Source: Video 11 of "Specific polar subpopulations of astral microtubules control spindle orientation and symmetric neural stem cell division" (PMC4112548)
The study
The authors image dividing neural progenitor cells in the developing mouse neocortex and test how astral microtubules relate to the orientation of the mitotic spindle, using very low doses of microtubule drugs among other perturbations.

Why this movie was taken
It belongs to a set comparing progenitors in solvent (DMSO) with progenitors in 30 pM nocodazole, a microtubule polymerization inhibitor. It shows a proliferating apical progenitor (Tis21::GFP-negative) in a cultured coronal slice of dorsolateral telencephalon from an E14.5 Tis21::GFP mouse. The caption says DMSO only, but it repeats the caption of the previous movie, and the panel order of the related figure suggests this may be the nocodazole-treated cell; the treatment is unsure. Grey shows DNA (vital dye Hoechst 33342); the chromosome plate is used as a readout of spindle orientation. Plate angles were measured relative to the apical (ventricular) surface. Single panel, 5 frames, 3 min apart, 12 min in total. No scale bar or clock is visible in the two frames supplied.

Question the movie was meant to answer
Does the orientation of the chromosome plate change over time in this dividing cell, and by how much?

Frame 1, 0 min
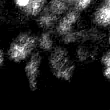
Apical progenitors form the neuroepithelium lining the ventricle: each keeps a small apical contact at the lumen and a long process toward the basal side. Their nuclei travel apically to divide, so mitoses normally occur beside the ventricle, here the DNA-free space below the lowest nuclei. During metaphase the chromosomes align midway between the spindle poles, so the plate lies perpendicular to the spindle. Astral microtubules link the poles to the cell cortex, where dynein, recruited through LGN and NuMA in these and other cells, pulls on them. A plate perpendicular to the apical surface predicts a cleavage that can share the narrow apical domain between both daughters, as expected in proliferative divisions of Tis21::GFP-negative cells [PMC8566538]. The experiment asks how steadily the spindle holds that orientation; 30 pM nocodazole would be far below doses that dismantle spindles, though whether this cell received it is uncertain.

Two Hoechst-stained masses border the lumen. One is narrow, smooth and nearly perpendicular to the surface, widest basally and tapering toward the lumen, which suits an interphase nucleus squeezed into an apical process better than a plate. Its neighbour is broad, dim and mottled, brightest at its apical end, and is the likelier dividing cell: chromosomes not yet aligned, or a plate seen partly face-on, would look like this. An interphase nucleus is not excluded. Its long axis lies at very roughly 65° to the apical surface, but there is no compact plate here whose angle would report the spindle.

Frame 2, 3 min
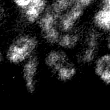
The broad DNA mass beside the ventricle becomes more compact and brighter, probably because this progenitor is gathering its chromosomes toward the spindle equator in prometaphase. Its DNA now has a dim, rounded basal part and a dense patch nearest the lumen, and the brightest DNA has gained nearly half in intensity since 0 min. In a progenitor of the same tissue without drug, chromosomes show this same two-part form just before they align into a plate. Kinetochore capture, chromosome-arm motors and kinetochore fibres drive such congression in dividing cells generally. Two overlapping nuclei, or a plate tilted in depth, could look similar.

The long axis of the mass has tipped to about 48° from the apical surface, from roughly 65° before. That need not mean the spindle turned, because chromosomes that are still unaligned do not report its axis.

The narrow, tapering nucleus next to it keeps its shape and stays nearly perpendicular to the surface, as expected of an interphase nucleus held between packed neighbours. Several more basal nuclei change outline without the field as a whole moving sideways, so nuclei moving in depth, or a small change of focus, probably contribute. No chromosome separation is visible.

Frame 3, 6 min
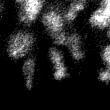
The progenitor has aligned its chromosomes: the two-part DNA mass of 3 min is now one continuous, dense bar beside the ventricle, most likely the metaphase plate seen edge-on. Its basal half has narrowed to about half its former width while brightening, and total DNA signal rises only slightly, so the same chromosomes have probably been drawn together by congression. The bar is thickest and brightest at its apical end, as in an untreated progenitor at the same stage.

The plate stands at about 77° to the apical surface, against about 48° for the DNA's long axis at 3 min. The field as a whole did not move sideways, so tissue drift does not explain that 30° change. Part of it is probably alignment itself, since the last chromosomes joining the plate change the outline; the spindle may also have swung or turned in depth, as cortical pulling on astral microtubules can make it do. DNA alone cannot separate these.

A plate this steep implies a spindle nearly parallel to the ventricle. The narrow tapering nucleus beside it is unchanged in angle, and I see no chromosome separation.

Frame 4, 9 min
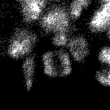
The apical progenitor has entered anaphase: its single chromosome plate has become two parallel bars of similar size, flanking a gap that holds little DNA. Their separation runs roughly along the ventricular surface, perpendicular to the plate of 6 min, which confirms that bar as the metaphase plate. The narrow tapering mass is unchanged, as an interphase nucleus would be.

In dividing cells generally, APC/C activation releases separase, which cuts the cohesin holding sister chromatids together. Shortening kinetochore fibres and spindle elongation then move them apart, with astral pulling probably contributing. The bars' apical ends curve toward each other, perhaps trailing chromosome arms; early anaphase in an untreated progenitor shows similar curved ends.

Both bars stand at about 80° to the apical surface, within about 5° of the 6 min plate, so no large rotation accompanied this step; 3 min sampling could miss brief rocking. This axis favours a furrow through or near the apical domain, but Hoechst shows neither membrane nor apical inheritance, and this stability alone cannot identify the treatment.

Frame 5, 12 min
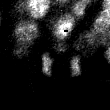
The progenitor has advanced to late anaphase: its two chromosome sets now lie about 1.7 times as far apart as at 9 min, with a DNA-free gap between them. Spindle elongation (anaphase B) probably drives much of this, as antiparallel midzone microtubules slide apart and cortical dynein pulls on astral microtubules, the two main force sources known from other cells [PMC5192431]. The curved apical ends have straightened into shorter, compact bars, consistent with trailing arms catching up and no chromatin bridge visible.

Both sets stand at about 86° to the ventricular surface and level with each other, so the division axis holds nearly parallel to it, with about 5° of change since 9 min. From the metaphase plate at 6 min to now, the chromosomes have turned by only about 10°, toward perpendicular. That fits a cleavage favouring shared apical membrane, but the furrow is unlabelled, and stability in one cell cannot reveal the treatment.

The narrow interphase nucleus has disappeared and most nuclei have moved or changed shape, so tissue or focus probably shifted. In this interval one set moves much farther than its sister, but several neighbouring nuclei shift the same way, and the sister had moved the farther of the two between 6 and 9 min. Measured from the metaphase plate, the two sets have travelled almost equally, so there is no sign of lasting unequal pulling.

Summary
Apical progenitors bring their nuclei to the ventricular surface to divide. There the spindle sets the cleavage plane, so its angle affects how the small apical membrane domain is shared. At 0–3 min the dividing cell's DNA is broad, oblique and uneven, then gains a dense apical patch; it most likely belongs to a cell still aligning its chromosomes, because an untreated progenitor in the same study looks alike just before its plate forms. A plate tilted in depth or overlapping nuclei remain possible. By 6 min it forms one bar steep to the surface, the metaphase plate seen edge-on. The sister chromatids separate between 6 and 9 min, presumably after APC/C activation and cohesin cleavage. By 12 min the two sets lie about 1.7 times farther apart, probably through spindle elongation powered by midzone sliding and cortical pulling. The chromosomes thus separate almost parallel to the ventricle, as expected if both daughters are to share apical membrane. Cytokinesis and apical inheritance are not visible. The narrow, tapering mass beside this cell is most likely an interphase nucleus.

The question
The movie answers partly. At 6 min the plate lies at about 77° to the apical surface, and the chromosome sets lie at about 81° at 9 min and 86° at 12 min. The cell therefore turned by only about 10° from metaphase through late anaphase, toward perpendicular, and part of that could be reading error, as the ventricular surface itself is unlabelled. Before the plate forms, the DNA's long axis goes from roughly 65° at 0 min to about 48° at 3 min, then to 77° at 6 min, while the field as a whole hardly moves sideways. If that was already a plate, it swung by about 30° between 3 and 6 min; more likely much of the change is chromosomes joining the plate. Brief rocking could be missed at 3 min intervals, and one cell cannot identify the treatment.

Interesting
1. The dividing cell's DNA narrows from broad (0–3 min) to bar-like (6 min). Congression explains this best, and an untreated progenitor does the same, but the spindle may also have rotated in depth, a movement that a plate angle in one plane misses. Low confidence for rotation. Fast z-stacks with labelled histone and centrosomes would test it.

2. The two chromosome sets take turns: relative to the field, one moves somewhat farther from 6 to 9 min, and its sister much farther from 9 to 12 min. Neighbouring nuclei shift in the direction of the second move, and the totals from the metaphase plate are almost equal, so tissue drift or a small shift of the whole cell or spindle is likelier than unequal cortical pulling. Low confidence in any spindle movement. Tracking both poles and the plasma membrane, with and without LGN or dynein inhibition, would separate cell drift from spindle movement.

3. Another apical cell at the edge of the field shows ring-like DNA at 3 min and two masses, one apical and one more basal, at 6–9 min; the apical one is gone at 12 min. It could be a second mitosis dividing along the apicobasal axis, or merely two overlapping nuclei. Very low confidence, as it is cut off. A wider field with phospho-histone H3 and tubulin staining after fixation would help.

